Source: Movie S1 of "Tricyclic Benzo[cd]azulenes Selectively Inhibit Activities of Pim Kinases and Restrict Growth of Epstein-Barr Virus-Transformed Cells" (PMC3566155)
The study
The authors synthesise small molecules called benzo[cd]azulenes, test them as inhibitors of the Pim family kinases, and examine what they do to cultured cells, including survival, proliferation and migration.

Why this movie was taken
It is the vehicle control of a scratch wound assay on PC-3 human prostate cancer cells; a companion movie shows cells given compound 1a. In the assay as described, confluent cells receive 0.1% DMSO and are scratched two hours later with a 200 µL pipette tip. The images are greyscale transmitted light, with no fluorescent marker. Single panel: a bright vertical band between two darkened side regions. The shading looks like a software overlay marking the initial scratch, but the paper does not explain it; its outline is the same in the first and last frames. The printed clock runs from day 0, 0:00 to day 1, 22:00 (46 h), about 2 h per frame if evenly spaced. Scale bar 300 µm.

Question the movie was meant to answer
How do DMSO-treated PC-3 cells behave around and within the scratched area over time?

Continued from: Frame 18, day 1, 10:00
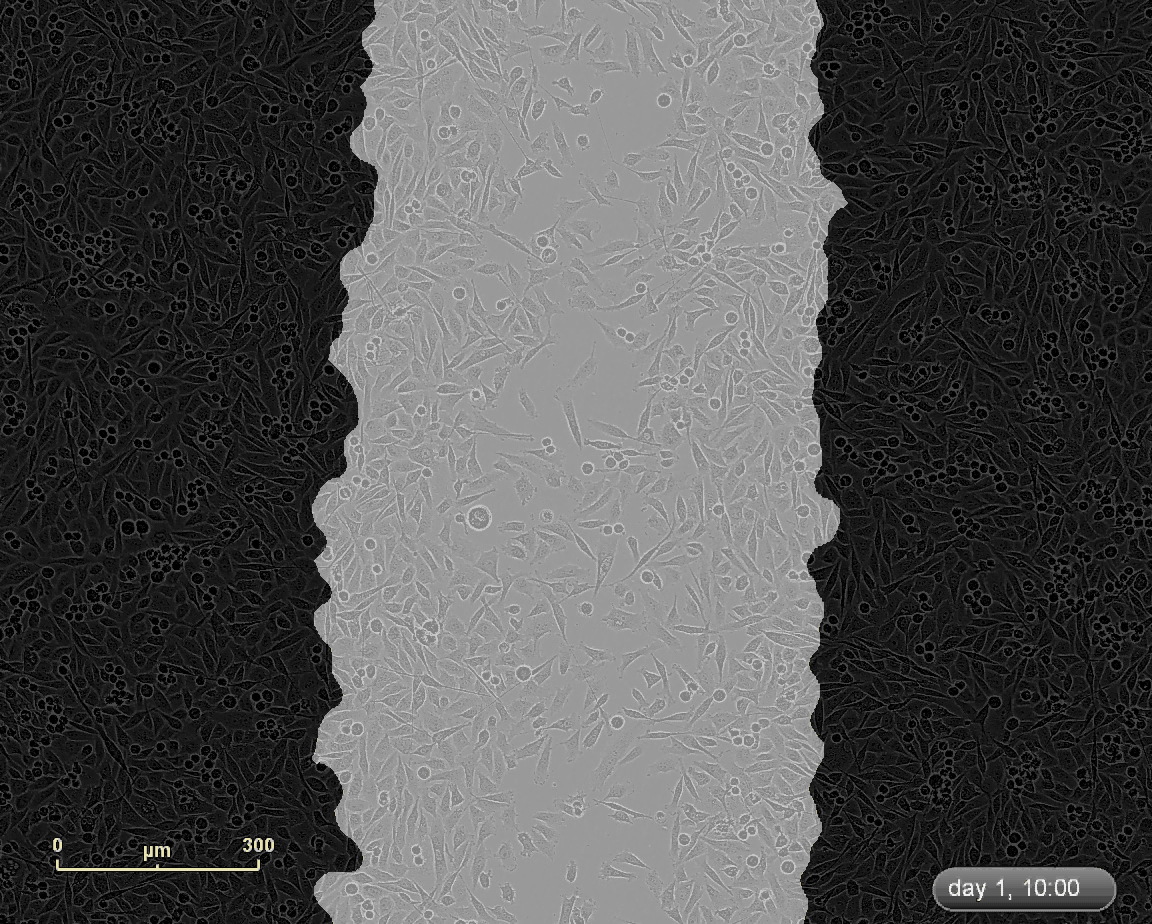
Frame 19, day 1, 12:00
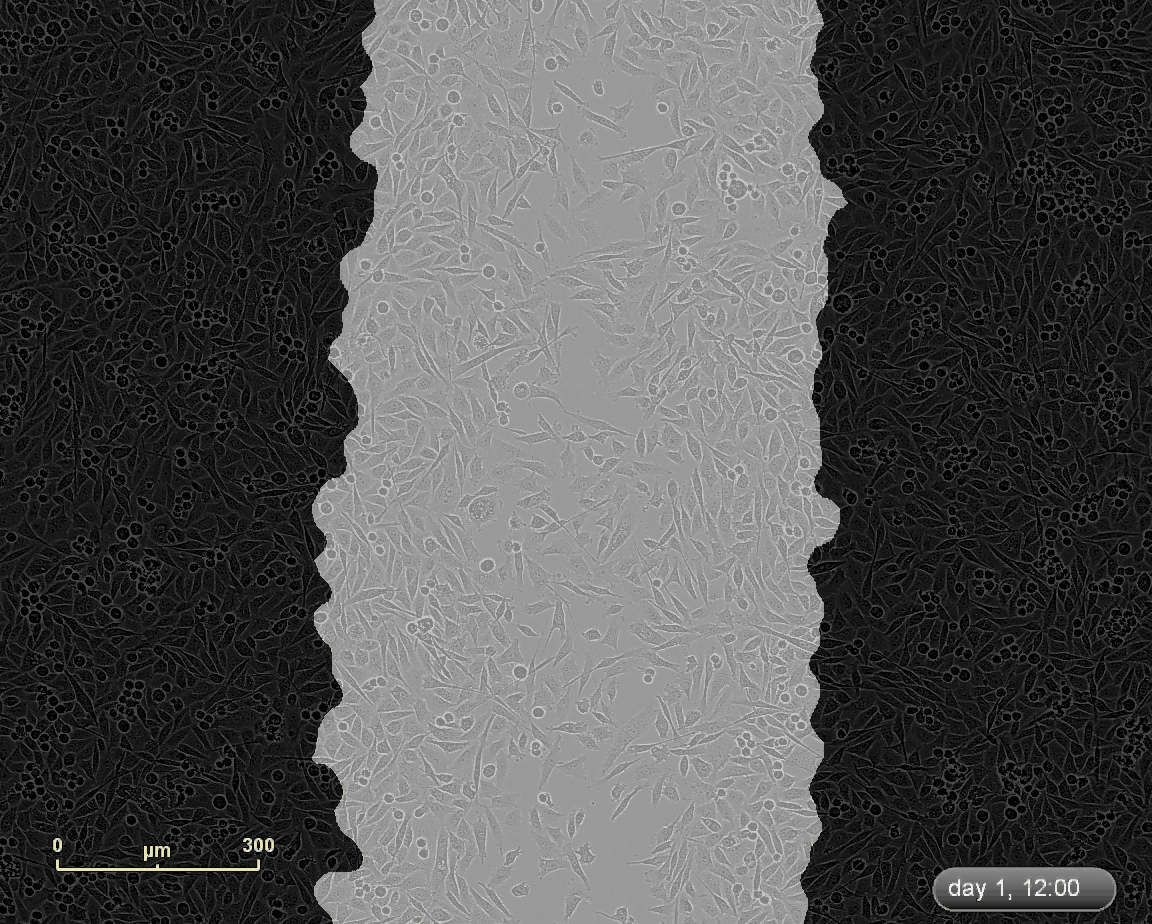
The PC-3 cells are consolidating the loose network and extending new links across its remaining openings. Elongated cells and processes from one belt now almost reach the other above the earlier bridge, and the pocket between these two crossings has narrowed to roughly 100 µm or less. A straight process over 100 µm long enters the open region near one end, where scattered cells also lie. The opposite end remains the most open, about 100 µm across, so infilling is still patchy.

The second giant cell, round at 10:00, has stayed in place but flattened: the bright halo of a tall sphere is largely lost, and a thin, irregular skirt now surrounds its granular centre. This looks like respreading on new integrin adhesions rather than fragmentation, so the cell probably survived its rounding. No division into two similar daughters is evident, which would fit a failed mitosis in a polyploid cell, although rounding without mitosis is possible.

The isolated round pairs in mid-wound are no longer evident there; daughters could have spread or doublets drifted away. A new cluster of round cells sits in one belt, and those in the flanks have regrouped, again suggesting loose attachment. The flanks stay dense.

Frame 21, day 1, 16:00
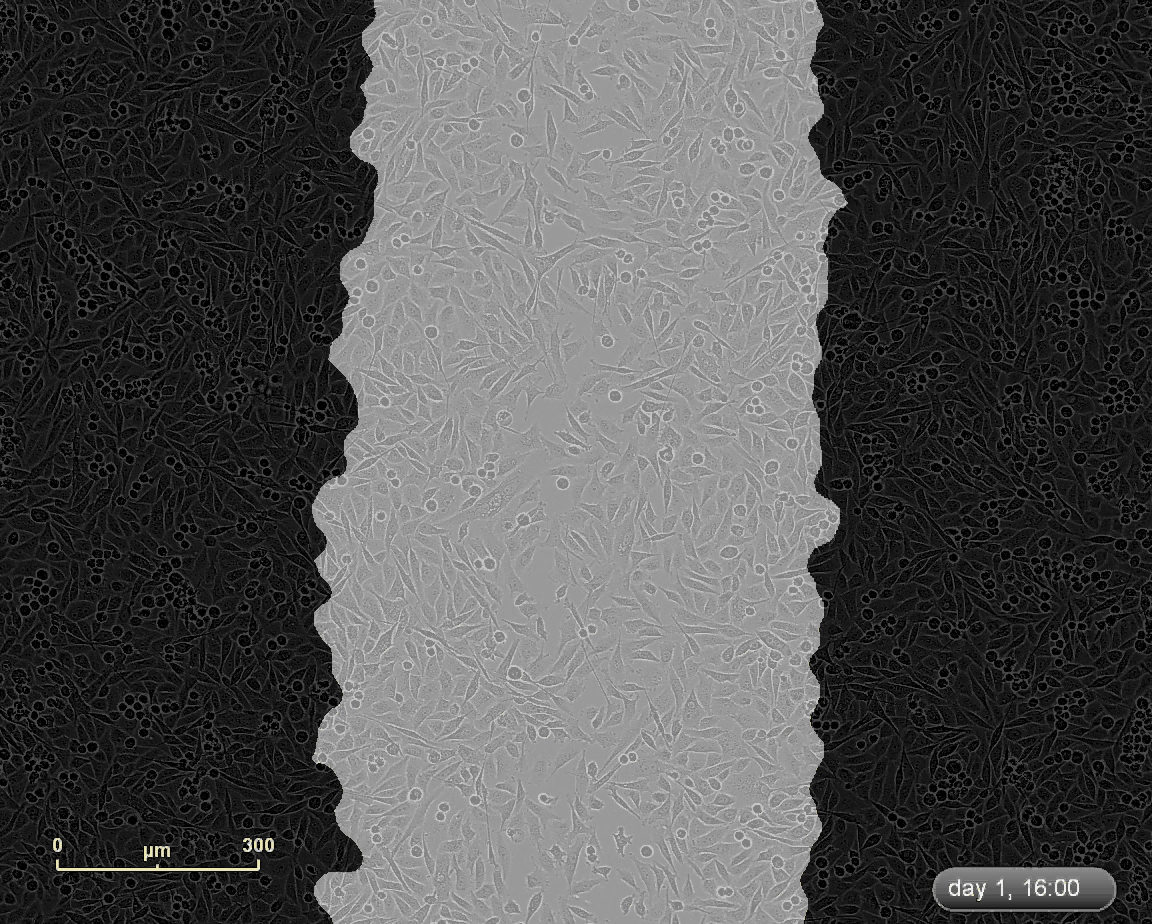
The PC-3 cells have turned the network of bridges into near-continuous, though still loose, occupation of the wound. Spread cells now fill most of the pocket between the two earlier crossings and much of the end with the long process, which is no longer evident. What remains is mostly patches up to about 50 µm wide along the midline, with the opposite end still among the sparsest. Cells in the middle point in many directions, as expected once free space stops biasing where they protrude; followers, spreading and some division could all contribute to this infilling.

The second giant cell continues to respread: by 14:00 it is a broad, flat cell with many granules or vesicles around its centre, and by 16:00 it has drawn out into a large, elongated form at the same site. It has not visibly divided, so it probably survived as one large, perhaps polyploid, cell, although its nuclei cannot be counted without a marker.

The cluster of round cells in one belt stays compact at 14:00 and loosens by 16:00, again fitting weak attachment. The flanks remain dense, so closure has not visibly depleted them.

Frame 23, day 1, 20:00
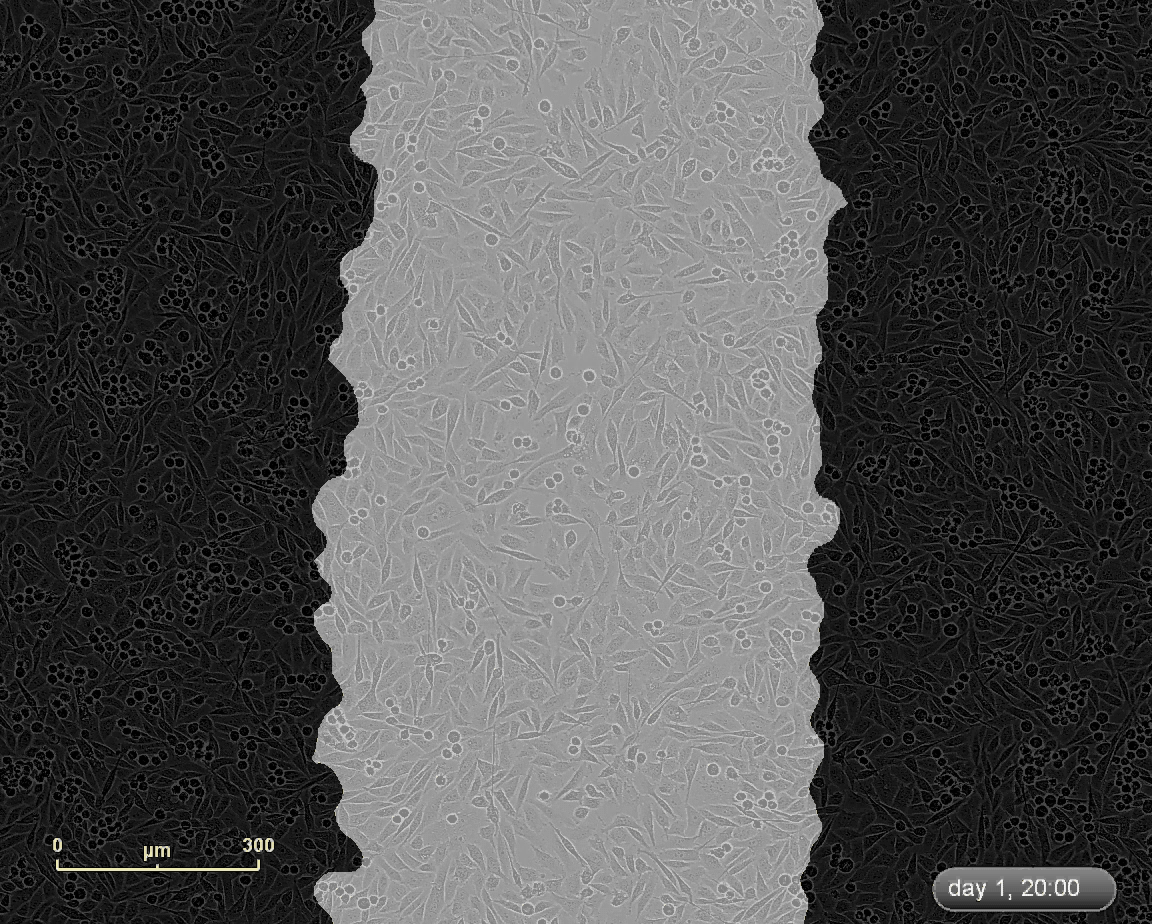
The PC-3 cells have all but closed the wound, and the former gap is becoming hard to distinguish from the flanks. Most of the midline patches fill by 18:00, with little net change after that. By 20:00 mainly slits and small openings up to about 50 µm remain, including toward the ends. Spread cells in the middle lie in many directions, so closure here means crowding by individuals, not the sealing of a sheet.

Groups of round cells are now more prominent within the belts, as in the flanks. They probably reflect weakly attached cells sitting among or on top of their neighbours as free substrate runs out; some pairs could be recent daughters.

At the site of the large granular cell, a spindle about 250 µm long stretches across by 18:00. By 20:00 a granular body lies at its inner end, about 150 µm from where the cell centre was at 16:00, with a thin process trailing behind. If this is the same cell, it not only survived and respread but migrates, its front pulling ahead of a slowly released rear; overlapping cells could still add to the apparent length. The flanks remain dense, so replacement by division or spreading is still likely.

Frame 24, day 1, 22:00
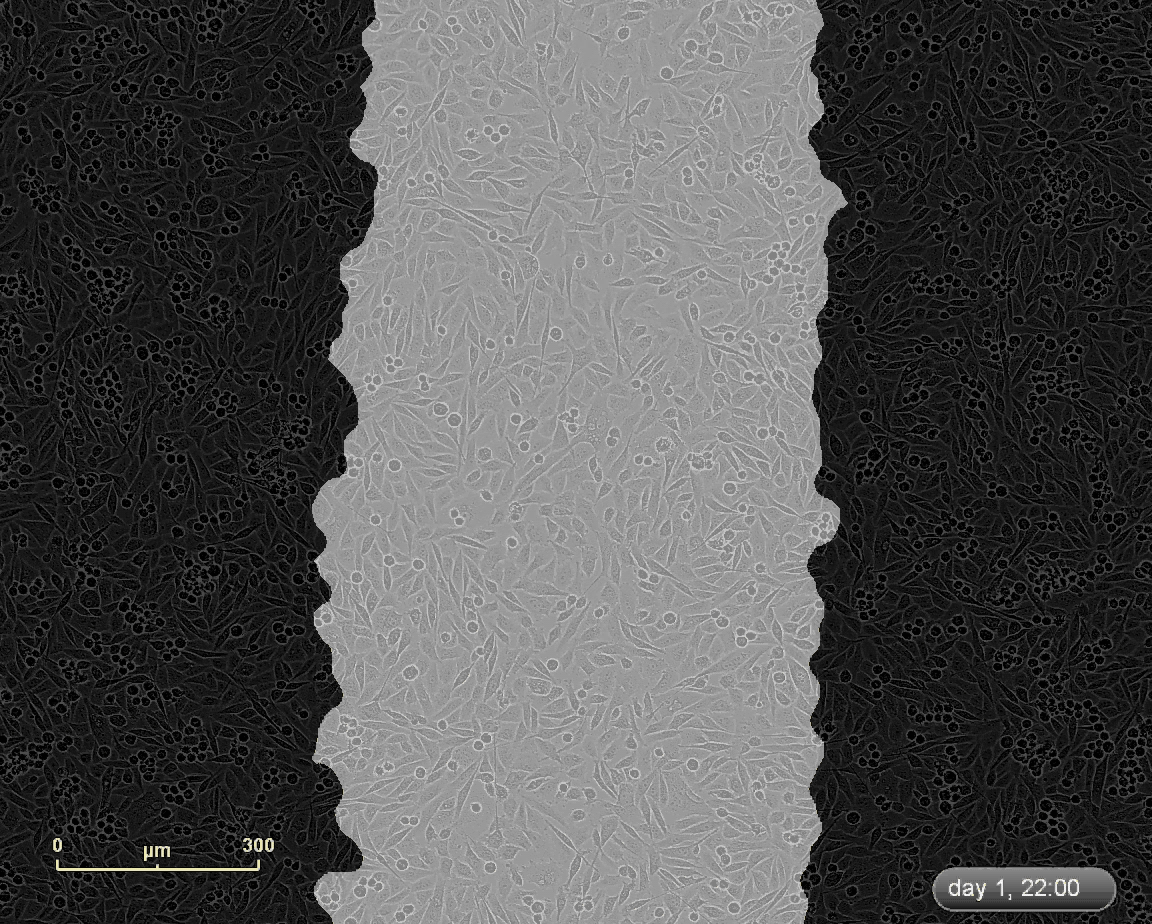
The PC-3 cells have essentially closed the wound and now mostly rearrange within it. Spread cells cover nearly all the former gap, with only small openings, and no seam marks where the two populations met. Individual cells still change position and shape, so motility persists without net advance; the granular, probably giant cell shifts again, still trailing a long process. About 350 µm per side in 46 h gives a minimum of 8 µm/h, but the belts advanced nearer 11 µm/h through most of the first day, slower than the fastest single cells because individuals turn and pause.

Clusters of round cells regroup in the flanks and belts, again fitting loose attachment. A few enlarged round cells appear among the spread cells, possibly in mitosis, and several small knobbly clusters near mid-wound could include blebbing or dying cells; neither can be confirmed.

With vehicle alone, the cells therefore close the wound while the flanks stay dense. Migration clearly contributes, but division's share remains unmeasured, and Pim's role requires comparison with compound 1a.

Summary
PC-3 cells close the wound as loosely associated individuals: actin-driven protrusion, integrin grip and myosin-driven rear retraction probably move each cell, while weak cell-cell adhesion leaves gaps between them. At 0:00 the wound is about 700 µm wide and nearly cell-free, and many flanking cells are round. Detected round cells in the flanks fall by about half within two hours as cells respread, and single cells cross the margins by 4:00. A broken fringe forms by 10:00, partly supplemented by a displaced clump that respreads mid-wound. Followers thicken it into belts, leaving about 400 µm open at 16:00 and 150-200 µm at day 1, 2:00. Scouts and followers then split the gap into pockets (day 1, 6:00), bridge it loosely (10:00-12:00) and leave only slits by 20:00. At 22:00 the gap is essentially closed without a seam. Middle cells point in many directions, probably because crowding removes the bias toward free space. Bare patches in the flanks largely close by 10:00 and the flanks then stay dense, so spreading and division probably replace emigrants.

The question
The movie clearly answers the descriptive question: DMSO-treated PC-3 cells respread, invade from both flanks and essentially close the wound within 46 h, the belts advancing near 11 µm/h per side through most of the first day. Day 0, 0:00 and 16:00 show the open wound and advancing belts; day 1, 6:00, 12:00 and 22:00 show pockets, bridging and closure. Migration clearly contributes, since cells cross the margins within hours and one apparent scout travelled about 180 µm in 6 h. The mechanism is only partly answered: division, spreading and cells carried in by medium also contribute in unknown proportions. In the companion movie with compound 1a, cells cover only about 70% of a similar wound at the same time, against nearly all here, but its flanks start sparser, so one field of each cannot isolate Pim's role. In other PC-3 scratch assays a different Pim inhibitor slowed closure without reducing viability (PMC2978147). Nor can the movie show whether DMSO itself alters behaviour.

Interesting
Two giant round cells, 30-35 µm across, appear at day 1, 6:00 and 10:00 and meet different fates. The first becomes a knobbly, many-lobed body by 8:00, probably dying or dividing abnormally. The second flattens by 12:00, becomes a broad granular cell by 14:00 and then elongates, without visible division; it probably survived as a polyploid cell and kept migrating. The shape changes are clear; ploidy, mitosis and death are guesses. Imaging histone-labelled cells every few minutes with a caspase reporter would test this.

Round cells, scattered at first, form increasingly conspicuous clusters in the flanks and, later, the belts. They could be a weakly adherent subpopulation, or cells displaced by crowding. Clustering is clear; the cause is moderately uncertain. Gentle washing, viability staining, mitotic markers and replating at different densities would separate these.

A straight thread trails a granular cell crossing the gap from day 1, 4:00, nears 200 µm at 6:00, persists at 8:00 and is gone by 10:00. Its far end runs into another cell, so a tether between cells is as plausible as a retraction fibre left by slow adhesion release. Faster imaging with membrane, actin and paxillin labels in mixed two-label cells would show whose membrane forms it.

